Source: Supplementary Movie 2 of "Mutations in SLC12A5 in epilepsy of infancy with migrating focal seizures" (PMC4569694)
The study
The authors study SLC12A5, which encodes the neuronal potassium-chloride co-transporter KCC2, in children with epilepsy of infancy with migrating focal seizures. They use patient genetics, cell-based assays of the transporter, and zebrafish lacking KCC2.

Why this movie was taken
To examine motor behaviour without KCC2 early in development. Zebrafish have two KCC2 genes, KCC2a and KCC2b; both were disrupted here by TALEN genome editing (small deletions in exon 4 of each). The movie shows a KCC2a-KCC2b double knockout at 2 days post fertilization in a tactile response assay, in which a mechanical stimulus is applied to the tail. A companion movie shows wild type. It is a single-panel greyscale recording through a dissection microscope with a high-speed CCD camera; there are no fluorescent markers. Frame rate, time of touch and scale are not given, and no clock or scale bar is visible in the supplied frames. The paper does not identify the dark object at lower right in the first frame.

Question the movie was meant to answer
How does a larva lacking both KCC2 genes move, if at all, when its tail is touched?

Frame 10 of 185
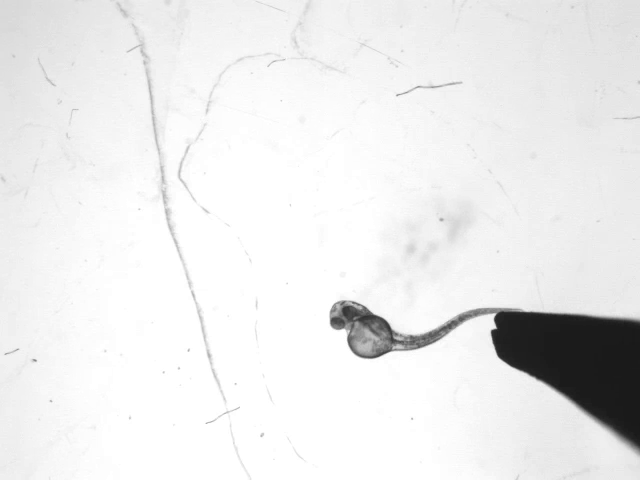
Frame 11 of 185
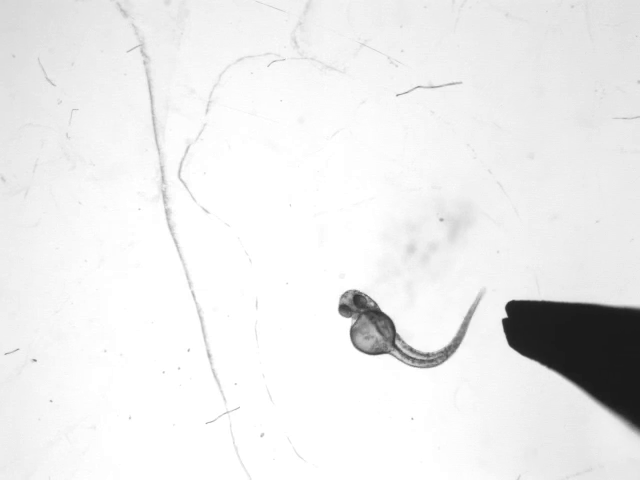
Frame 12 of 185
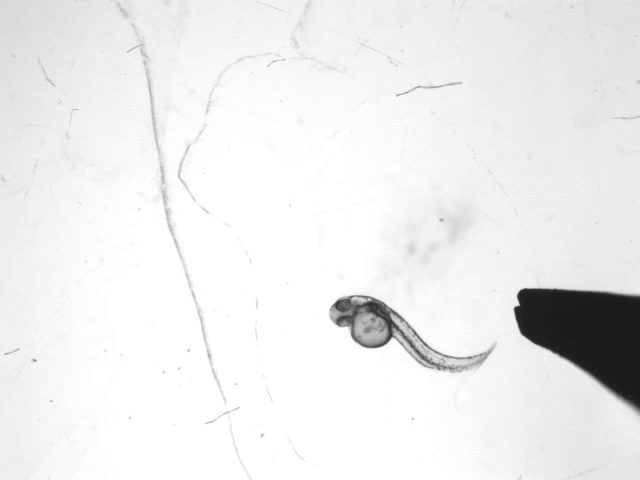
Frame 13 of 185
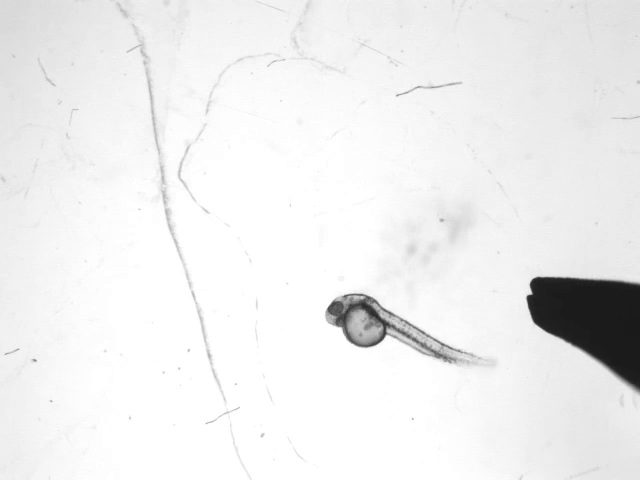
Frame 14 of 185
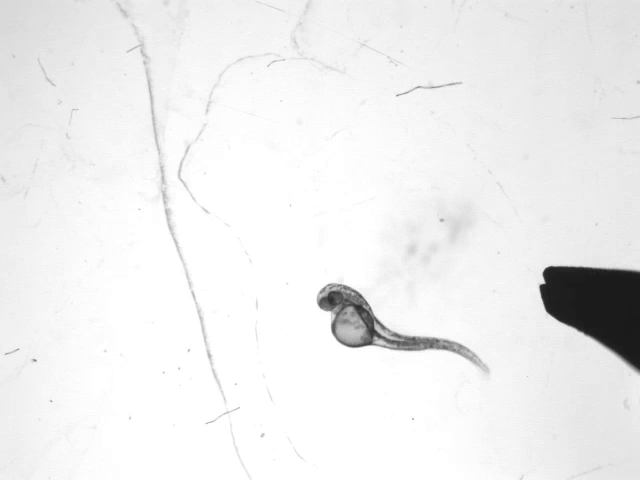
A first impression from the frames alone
Late strong bends may lie on the side opposite the first escape bend. Seen: in the touch-driven phase (frames 11, 12, 15, 17, 20) the tail mostly curves toward the back side, away from the side the tool came from. In later events (58, 77-79, 95, 132-137, 153) the tail tip or rear trunk curves toward the yolk side, with the head turning its back to the camera. The same flank seems to face the camera throughout. Inference: if the head roll gives the true geometry, the escape bend is to one side and most late bends are to the other. That would fit rebound firing of the half-cord that was inhibited, or depolarized by glycine, during the first bends. This goes beyond simple repetition of one side. The projection leaves true left and right uncertain.

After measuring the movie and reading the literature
Opposite-side late bends not shown: the larva rolls
A touched fish larva lacking KCC2 curves toward its back in the picture at first and toward its yolk in most later jerks, but because its body rolls in between and bends are seen in projection, the movie cannot show that the later jerks use the other side of the body.

Said first: the decisive test, the roll sign of the larva at its first bend, was tried and did not decide, and a second view or more knockout larvae do not exist in these movies. All statements concern one knockout larva.

The first reader saw the tail curve to the back during the escape and to the yolk later, and inferred late bends on the opposite side, perhaps by rebound. The picture-level pattern is largely there: +83 and +77 degrees at frames 11-12, then 7 of 9 later events toward the yolk, from -13 to -50. It is not clean. Frame 14 is already yolk-side (-23), two late events are back-side (88-91 tracked, 99-102 by eye), slack posture measures about +20, and four of the seven yolk-side events are strongly foreshortened, with the tail seen end-on.

The inference needs a fixed viewing attitude. That premise fails: the two eyes are apart, then superimposed at 16-17, apart again, superimposed at 67 and 85, and the head shows a full dorsal-type view at 75-80. Because fish bend sideways (established), the same bend looks back-curved or yolk-curved depending on roll.

By appearance I read belly-tilt at the first bend and back-tilt later, which would put most late bends on the same flank as the first. The measurements do not secure this. The upper eye was darker in 6 of 6 early frames, but with 2-pixel jitter the sign held in 2 of 6 early and 1 of 12 later frames. Eye-edge strength came out the other way, though it is confounded by background. I therefore give same flank about 45%, opposite flank about 20%, and otherwise mixed or undecidable.

Wild type shows that the image sign change is not peculiar to the knockout: a back-side curve at 9-10, an end-on tail at 14, a yolk-side curve at 18, then visible left-right alternation once seen from above. Its late bends cannot be tested because it swims away.

The jerkiness is in the source paper. Side is not mentioned in the passages read; Figs 1 and 6 and the supplement text contain no fish data.

Mechanism is untested. In younger wild-type embryos one touch can yield up to three alternating fictive coils, and depolarizing glycinergic bursts are said not to drive the coil, so an opposite-side bend would not by itself indicate rebound. Glycine-receptor block gives bilateral shortening instead.

Verdict: curvature pattern partly confirmed; opposite-side claim not supported; most likely projection and roll mixed with ordinary alternation.

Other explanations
1. Late bends truly opposite the first, through rebound or depolarizing glycine (first reader). For: 7 of 9 late events have opposite image sign, and the edge measure does not support a roll reversal of the kind I infer. Against: needs a roll sign that is the same at both times, unproven; frame 14 and 2 of 9 late events break the pattern. Opposite side about 20%; rebound as its cause under 5% and untested.
2. Strict same-flank repetition of all late bends. For: roll-corrected reading of the 7 yolk-side events. Against: 88-91 and 99-102. About 15%.
3. Bilateral or dorsal flexion, as under glycine-receptor block (PMC7438329: shortening, zigzag notochord, dorsal bending under nifedipine). Against: no zigzag notochord seen; wild type makes the same back-side curve at frames 9-10; shortening coincides with an end-on tail. About 10% for the touch phase.
4. Passive settling or dish contact. Fits slow drift (27-36, 100-130), not fast reversals at 56-63 or 74-83. About 10% for the main events.
Rivals 1 and 2 concern true side and can coexist with the best explanation, which concerns what the picture can show.

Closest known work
PMC4569694 (source, passages opened): same experiment, jerky response reported; no side analysis.
PMC4179717 (passages opened), nearest for the mechanism: touch evokes contralateral flexion, one touch in about 1-dpf embryos can give up to three fictive alternating coils, and depolarizing glycinergic bursts opposite the coil are said not to drive it. Same: repeated post-touch bends under depolarizing glycine. Differs: younger, paralysed, not KCC2 mutants.
PMC7438329 (passages opened), nearest for the assay: strychnine and other blockers cause bilateral shortening at 48 hpf. Differs: drug block, simultaneous contraction.
PMC4925712 (passages opened): review of glycinergic defects; late opposite-side bends not found in those passages.
PMC11513385 (passages opened): kcc2a crispants with normal motor function; not a double mutant.
Left as new: only an untested description of the side of late jerks in one larva.

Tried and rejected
Eye darkness as a depth cue: suggestive in 6 of 6 early frames, but sign secure under 2-px jitter in only 2 of 6 early and 1 of 12 later frames; demoted. Eye-edge strength: opposite to my roll reading, confounded by the bright background beside the protruding eye; it cannot be used to rescue either view. Automatic eye finding locked onto yolk or hindbrain; discarded. Tip-angle curve at 98-103: spoiled by debris. Wild-type automatic tracking failed at 4, 27, 28, 32 and from 34 on for debris or leaving view; only frames checked by eye used. Frequency: frame rate not given, not calculated. Ten literature searches attempted across this question gave no direct match for late-bend side in KCC2 or glycine mutants (eight counted).

